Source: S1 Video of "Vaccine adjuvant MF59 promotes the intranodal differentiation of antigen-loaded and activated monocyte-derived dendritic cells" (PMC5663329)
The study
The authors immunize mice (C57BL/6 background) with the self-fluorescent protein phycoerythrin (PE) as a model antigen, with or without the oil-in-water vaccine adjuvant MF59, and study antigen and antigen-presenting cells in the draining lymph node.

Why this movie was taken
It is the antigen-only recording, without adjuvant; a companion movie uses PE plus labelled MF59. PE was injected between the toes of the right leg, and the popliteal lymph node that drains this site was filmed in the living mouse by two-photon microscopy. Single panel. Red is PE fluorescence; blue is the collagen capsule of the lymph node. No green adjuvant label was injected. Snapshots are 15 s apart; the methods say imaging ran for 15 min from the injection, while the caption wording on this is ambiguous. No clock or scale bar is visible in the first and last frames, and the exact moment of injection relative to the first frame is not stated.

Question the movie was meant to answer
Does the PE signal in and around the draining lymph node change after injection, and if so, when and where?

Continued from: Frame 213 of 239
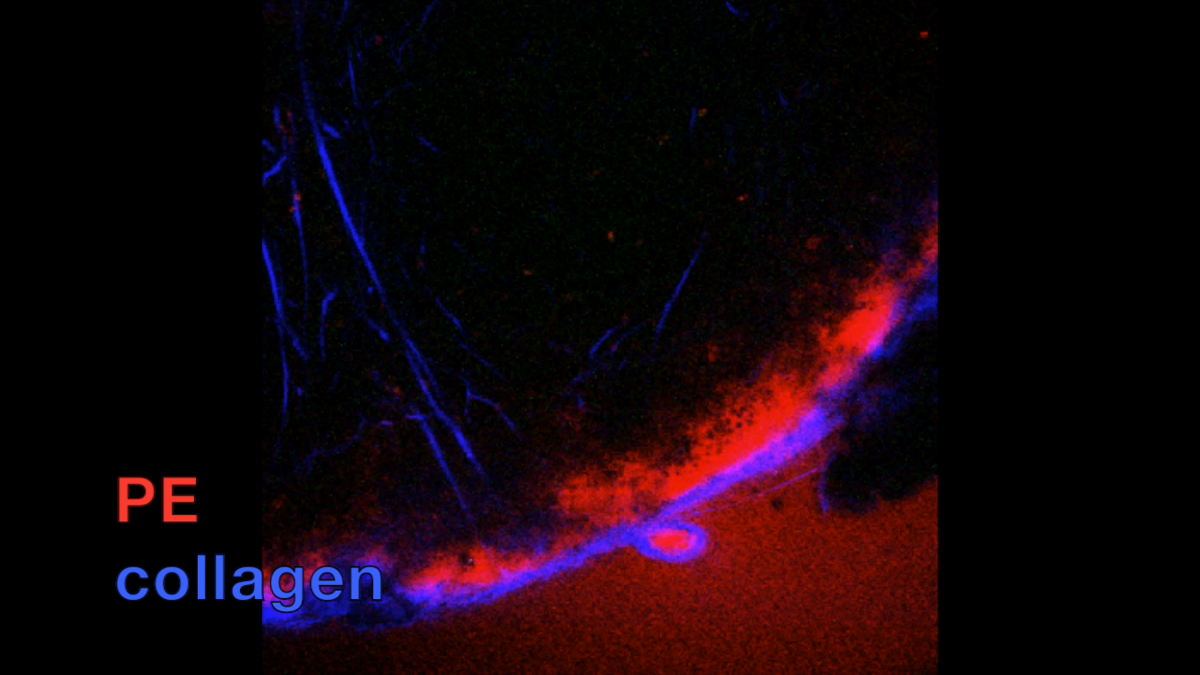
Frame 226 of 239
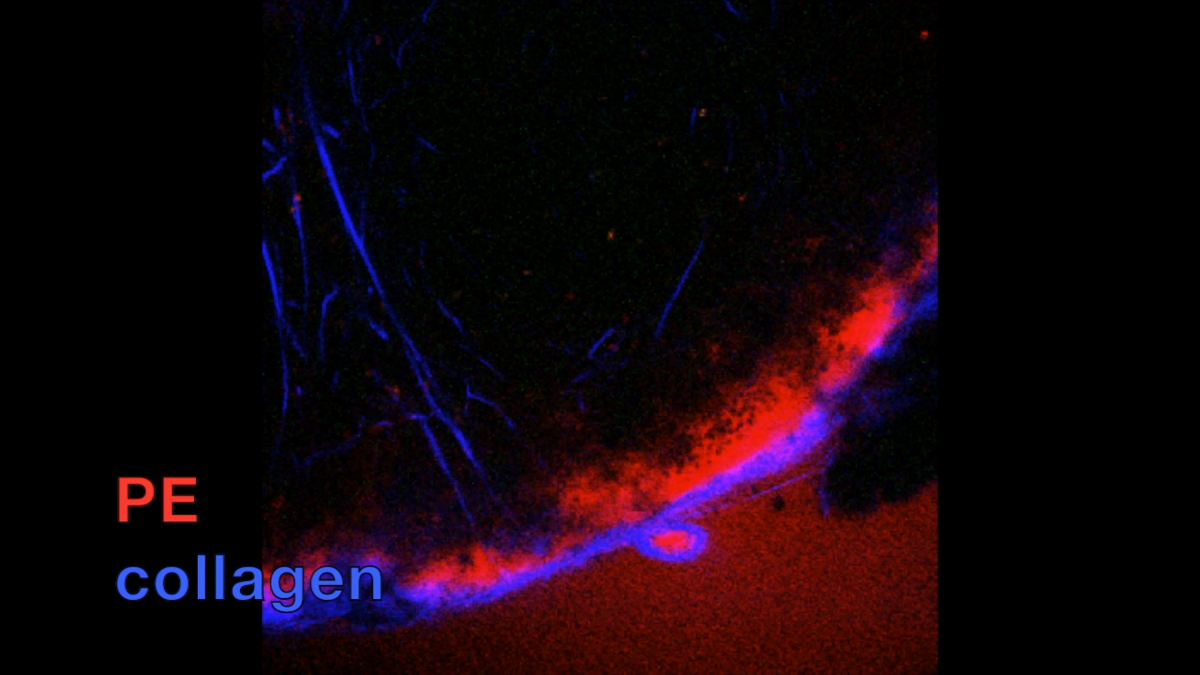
PE remains in the sinus and between the cells along its inner side, with no sign that it has moved deeper. In this single step, the dark gaps along the inner edge of the patch beside the fat-like pocket look more distinct, though their number across the fringe does not clearly change. These are probably cells bathed in PE that still exclude it. The round gap outside sharpens in the same step, so a focal shift may be what makes them clearer.

The lymphatic's clear lumen shrinks slightly within a nearly unchanged collar, and the tissue outside dims a little. The dimming continues the earlier trend and fits slow loss of PE from that tissue, though bleaching could contribute; the lumen's centre remains at or close to saturation, so its PE level cannot be judged.

The two cell-sized, PE-only spots just beyond the fringe stay in place but do not clearly brighten, and the ring-like one becomes less distinct. PE capture by these cells therefore shows no further progress here, although a changed focus could hide it.

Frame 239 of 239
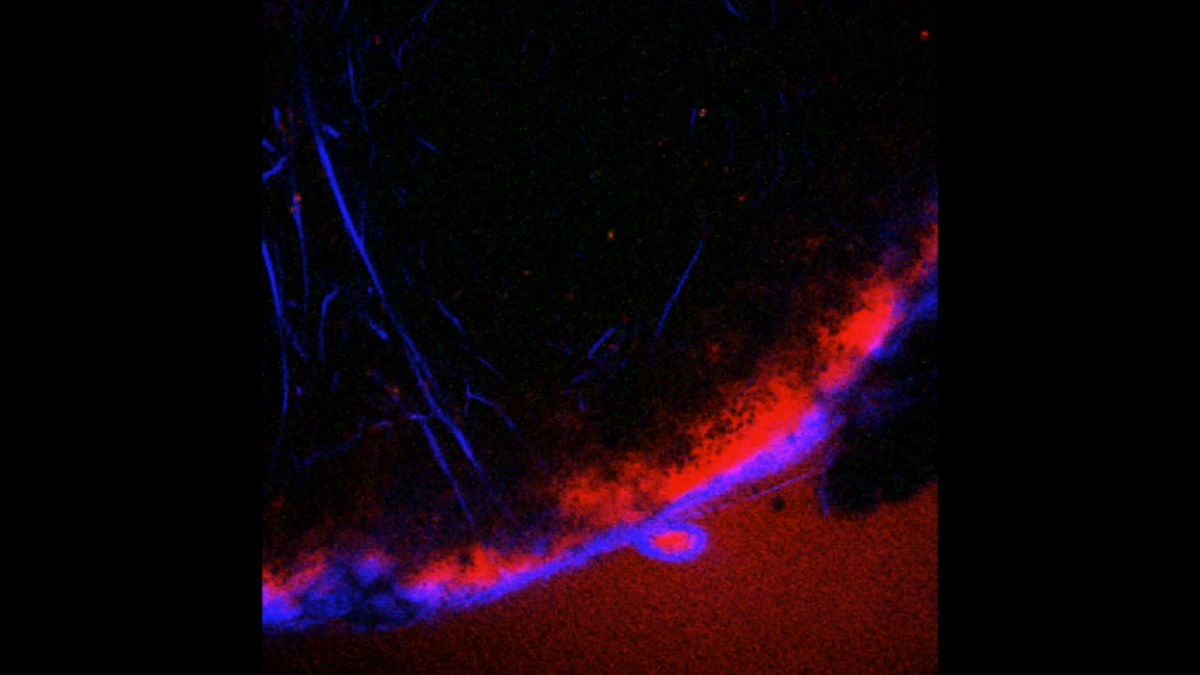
The node shows no new event: PE still fills the sinus, the intercellular fringe and the lymphatic lumen, the tissue outside is unchanged, and the background grain repeats. This is probably the last snapshot, held on screen.

The fading labels uncover a stretch of capsule far from the fat-like pocket, where the collagen is broad and mottled and the PE band is broken before resuming beyond it. PE ran nearly unbroken through this stretch when it first arrived, and faded there as more collagen came into view. The plane has therefore probably moved into thick or obliquely cut capsule, so this need not be a real block to lymph.

Overall, PE alone reached the node between the first two snapshots and stayed mostly in the sinus and between cells just inside it, while PE outside rose and then declined. Two cell-sized spots beyond the fringe probably carry PE, but uptake is not proven, and saturation could hide uptake in the sinus.

The timing remains uncertain: 16 snapshots at 15 s span under 4 min, whereas a 15 min recording fits steps of about 1 min, the step shown by the companion movie's clock.

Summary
The popliteal node filters lymph from the foot: afferent lymphatics empty into the subcapsular sinus, whose cellular floor generally limits entry of large proteins such as PE. The first snapshot shows no clear PE. By the next (frame 16), PE filled the sinus and a collared vessel, probably an afferent lymphatic. Such sudden filling fits free protein in lymph better than delivery by migrating skin cells.

PE then spread outside the capsule but spared a fat-like pocket. Tissue near the vessel reached its plateau at about frames 46 to 76 and was falling by frame 106, while the farthest tissue peaked only at about frame 121, as expected of outward spread. By the end, the signal near the vessel was less than half its peak. Inside, PE became more extensive along the sinus beside the pocket and formed a lacy fringe around dark, cell-sized gaps, growing from about frame 76 onward. The deeper cortex stayed largely dark, apart from two cell-sized, PE-only spots just beyond the fringe. The movie holds 16 snapshots. At the stated 15 s they span under 4 min; a 15 min recording fits steps of about 1 min, as on the companion movie's clock. Focus drifted throughout, bringing more collagen into view.

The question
Yes, the PE signal changes, first in the sinus and the vessel and then in the tissue outside. Frames 1 and 16 show arrival clearly; frames 31 to 76 show outer build-up, and frames 106 to 226 its decline, starting near the vessel. Growth of the inner fringe (frames 76 to 226) is likely but partly confounded by focal drift.

The movie answers "whether" and "where" clearly, but "when" only partly: the injection time is not stated, the step length is uncertain, and a gap may separate the first two snapshots. It cannot show whether PE had peaked in the saturated sinus and vessel, was taken up by cells there, or entered the cortex later. In the companion movie with MF59, PE likewise appears between the first two clocked snapshots, 0 and 1 min, but different views prevent a fair comparison of amounts.

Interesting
1. PE outlines many dark, cell-sized gaps along the sinus's inner side. These may be lymphocytes or sinus cells bathed in antigen without visible uptake. I am fairly confident they exclude PE, but not of their identity. Labelling CD169, B cells and LYVE-1, with unsaturated z-stacks, would identify the cells and locate the sinus floor.

2. Two cell-sized spots just beyond the fringe, one of them ring-shaped, brighten in place from about frame 136 and show PE signal without the second-channel signal of autofluorescent specks. They may be macrophages, dendritic cells or B cells capturing PE. Confidence is moderate that the signal is PE and low that it is uptake, since drift could bring them into focus. Z-stacks with cell labels would test it.

3. PE spreads around the vessel outside the capsule, then declines. This could be lymphatic leakage or fluid tracking from the foot, followed by drainage. The rise is convincing; its source is uncertain. Bleaching could contribute to the fall, but the fringe brightens in the same scans, so it is unlikely to be the whole cause. Smaller injected volumes, an inert tracer of similar size and reduced laser exposure would separate these.

4. The vessel's lumen looks wide and its wall thin after PE arrives, then the lumen narrows within a thicker-looking collar. This could be distension by injected fluid followed by recoil, or contraction. Confidence is low because the cut shifts, and saturated PE hides any dilution. Fast z-stacks with labelled lymphatic endothelium and muscle, across injection volumes, would test it.

